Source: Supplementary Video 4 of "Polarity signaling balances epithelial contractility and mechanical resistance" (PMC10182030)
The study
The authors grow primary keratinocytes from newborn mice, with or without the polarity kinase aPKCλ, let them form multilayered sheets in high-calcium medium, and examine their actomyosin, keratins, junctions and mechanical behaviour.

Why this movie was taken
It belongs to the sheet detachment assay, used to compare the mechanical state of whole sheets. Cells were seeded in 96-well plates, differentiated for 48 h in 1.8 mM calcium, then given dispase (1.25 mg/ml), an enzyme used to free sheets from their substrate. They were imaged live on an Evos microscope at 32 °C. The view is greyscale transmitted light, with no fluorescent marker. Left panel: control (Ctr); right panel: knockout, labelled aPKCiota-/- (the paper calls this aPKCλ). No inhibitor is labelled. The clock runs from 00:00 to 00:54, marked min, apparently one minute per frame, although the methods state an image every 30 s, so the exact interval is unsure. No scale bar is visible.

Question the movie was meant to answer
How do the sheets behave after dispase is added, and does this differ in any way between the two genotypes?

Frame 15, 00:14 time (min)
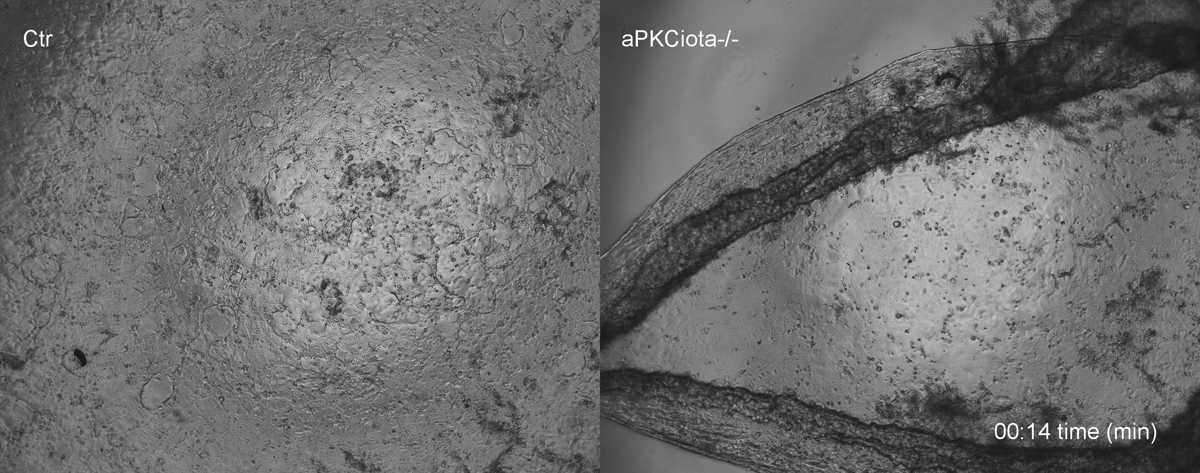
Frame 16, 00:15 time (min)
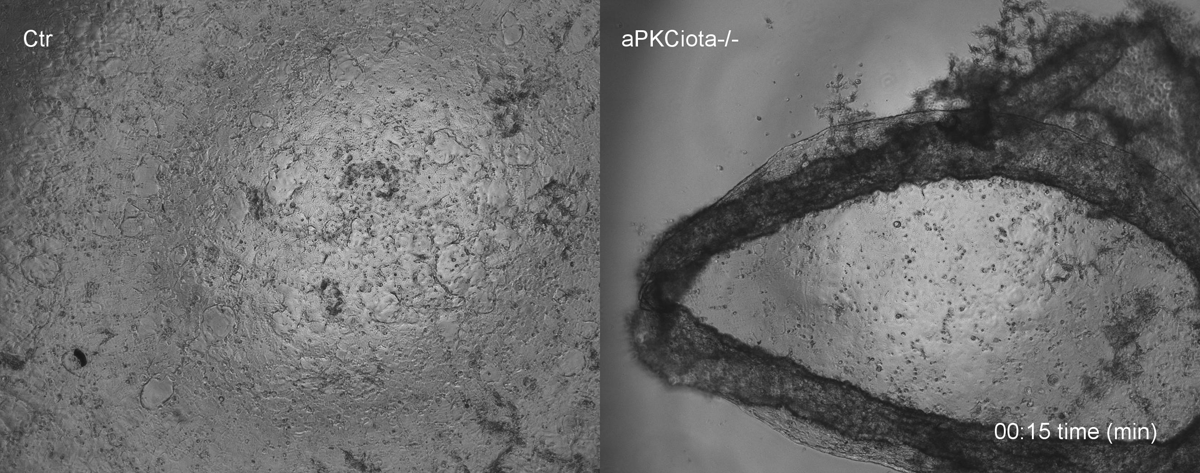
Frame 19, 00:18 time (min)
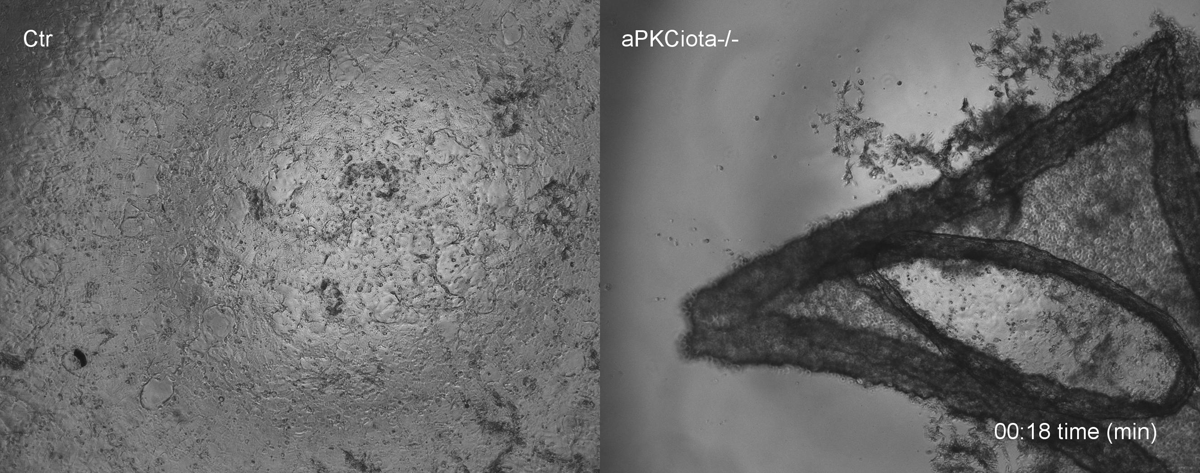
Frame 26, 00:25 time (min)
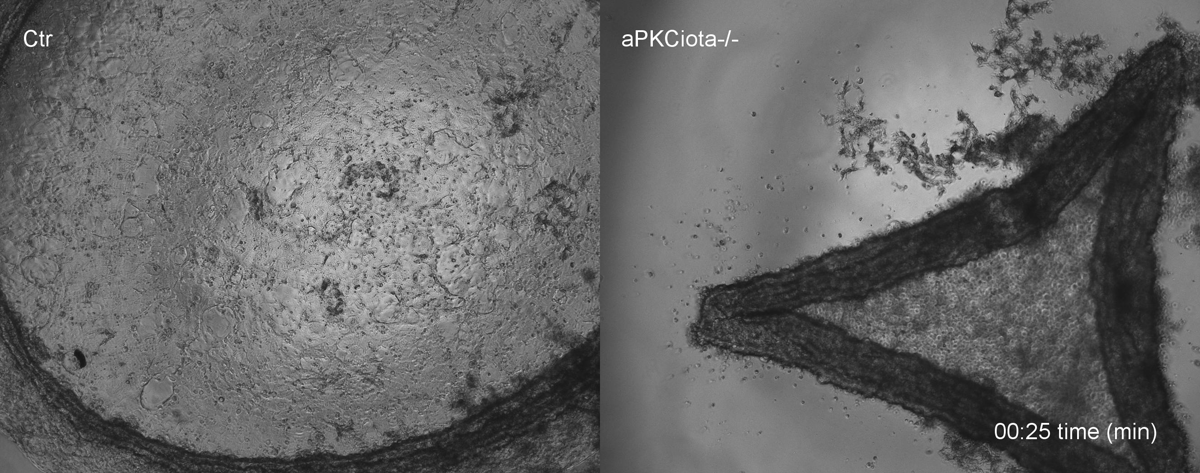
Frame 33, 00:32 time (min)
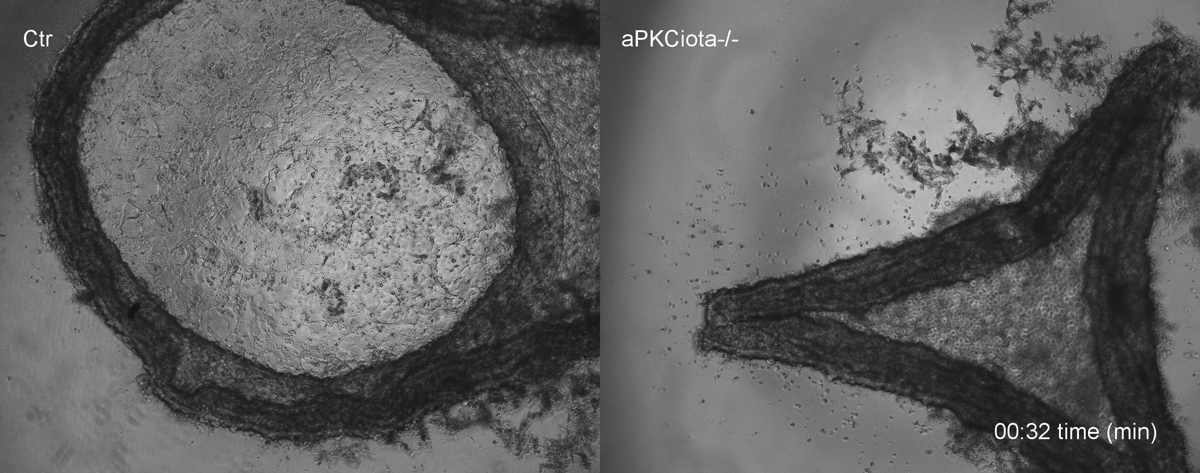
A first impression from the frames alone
Tissue already freed from the matrix seems to compact faster in the knockout. Seen: both sheets show a thin, pale flap with fine lines outside the dark fold, which later merges into a thick rolled edge. In the knockout the flap is broad at minute 14 and largely gone about two minutes later. In the control a similar flap lasts from about minute 25 to 32. Inference: this flap has left the substrate, so slow matrix digestion alone should not set its compaction. Faster compaction would point to higher tension or lower tissue viscosity in the knockout. The caveat is that the front keeps feeding the flap, so its width also depends on peel speed.

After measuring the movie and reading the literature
Freed rim closes faster in one knockout sheet
In one knockout and one control skin-cell sheet being freed by enzyme, the loose rim closed faster in the knockout even when peeling had almost stopped, but with one well each, and the rim apparently rolling over, the cause is untested.

Two limits come first. Strain in the freed tissue, the decisive test, could not be tracked: 14% and then 0% of knockout patches passed the consistency check, against 89-100% in attached tissue. And there is one knockout and one control well, with no other dispase movie.

When dispase frees a keratinocyte sheet, tissue behind the peel front can shorten, bend or roll. The first reader saw a pale flap outside the dark fold that vanishes sooner without aPKCλ. The flap is there: knockout frames 14-16, control about 25-33. Its width falls 79-44-7 px in the knockout, and from 43 to 8 px over frames 29-33 in the control.

Flap lifetime is a poor measure, because the knockout front ran at about 65 px per frame before closure and the control at 25-31. While the control front moves, the outer edge keeps pace with it. Position also matters: the left edge of the control sheet has hardly any broad flap.

I therefore compared intervals in which the front was nearly stopped. The knockout rim closed 36, 35, 41, 37 and 23 px in one frame, on 5 of 5 neighbouring lines where the front had slowed. No control interval of 27 exceeded 15; twelve on clean lines gave a median of 8. This went against my earlier view that duration mainly follows front speed, and favours the reader. Yet all five values share one interval. The rim was wider after a faster peel, corners were forming and could pull, a later knockout value, 13, overlaps control, and lags between front and outer edge overlap. A catching-up rim remains a serious rival.

Nor is closure simply compaction. A control marker is passed by the front, lags, looks edge-on at frame 31, then crosses the rim to its inner edge by frame 34; a knockout debris arc changes curvature and makes a similar crossing. I infer rolling, from one marker per sheet.

The paper reports that aPKC loss raises contractility and hastens detachment, reversed by blebbistatin. Its main figures do not show rim kinetics; its supplementary stills could not be opened. Myosin-dependent shrinkage and curling of freed sheets are known. What remains is faster rim closure at matched front speed in one knockout well. Tension, viscosity and peel history are not separated; replicate wells imaged faster, with surface markers and blebbistatin, would separate them.

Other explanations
1. Peel history and fold geometry (about 40%): a fast front leaves a wider lagging rim that catches up when the front stops; corner pulling adds to it. For: wider KO starting rim, corners at frames 16-18, similar final rims (about 57-65 px), strong variation with position in the control sheet. Against: none of 12 clean control intervals approaches the frame-16 KO values. No control rim after an equally fast peel exists to settle it.
2. Faster matrix digestion alone: can hasten peeling but does not directly explain closure with the front stalled; it can act through peel history, rival 1.
3. Higher tension versus lower viscosity, as the cause inside the best reading: cannot be separated here. The paper's blebbistatin result makes tension the likelier; inference.
4. Clock or scale artefact (under 5%): 1 min or 30 s per frame affects both panels equally only if they share an interval; equal magnification is assumed, with no scale bar.

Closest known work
Nearest opened: PMC10182030 (source, passages): same movie and genotype, faster detachment and greater contractility. Left over: rim closure rate at matched front speed, in 1 KO and 1 control well.
PMC3599259 (passages): dispase-freed keratinocyte sheets shrink to 20-25% of area, 60-70% with blebbistatin. Same myosin-dependent shrinkage; no aPKC or minute-scale rim tracking in passages read.
PMC5931581 (passages): dispase-freed tumour sheets curl toward one side. Same curling; different cells, with shaking, over hours, and thick sheets did not curl.
PMC6398478 (passages): contractile stress drives epithelial detachment in tubes. Same principle, other geometry.
PMC7954791 (not opened, abstract opening only): MAGI, aPKC and tension in epithelial sheets.

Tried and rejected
My first reading, that flap duration mainly follows front speed, was weakened by the matched-front test and is now a rival. Patch tracking of strain: attached tissue passed forward-backward checks at 89-100%, control flap 26-43%, KO flap 14% then 0%; its gradients were discarded. Difference-based front detection failed on several KO lines because of debris; front speed times lag was dropped. Correlation-based detection worked on the KO lines before the rim reached the line end; it glitched on control left-side lines 4-5, and control line 3 gave some negative closures after its outer edge had settled. K2 outer edge in a check locked on shed debris; early C3 and K3 flap starts are unreliable. Searches on curling found little on freed stratified sheets.

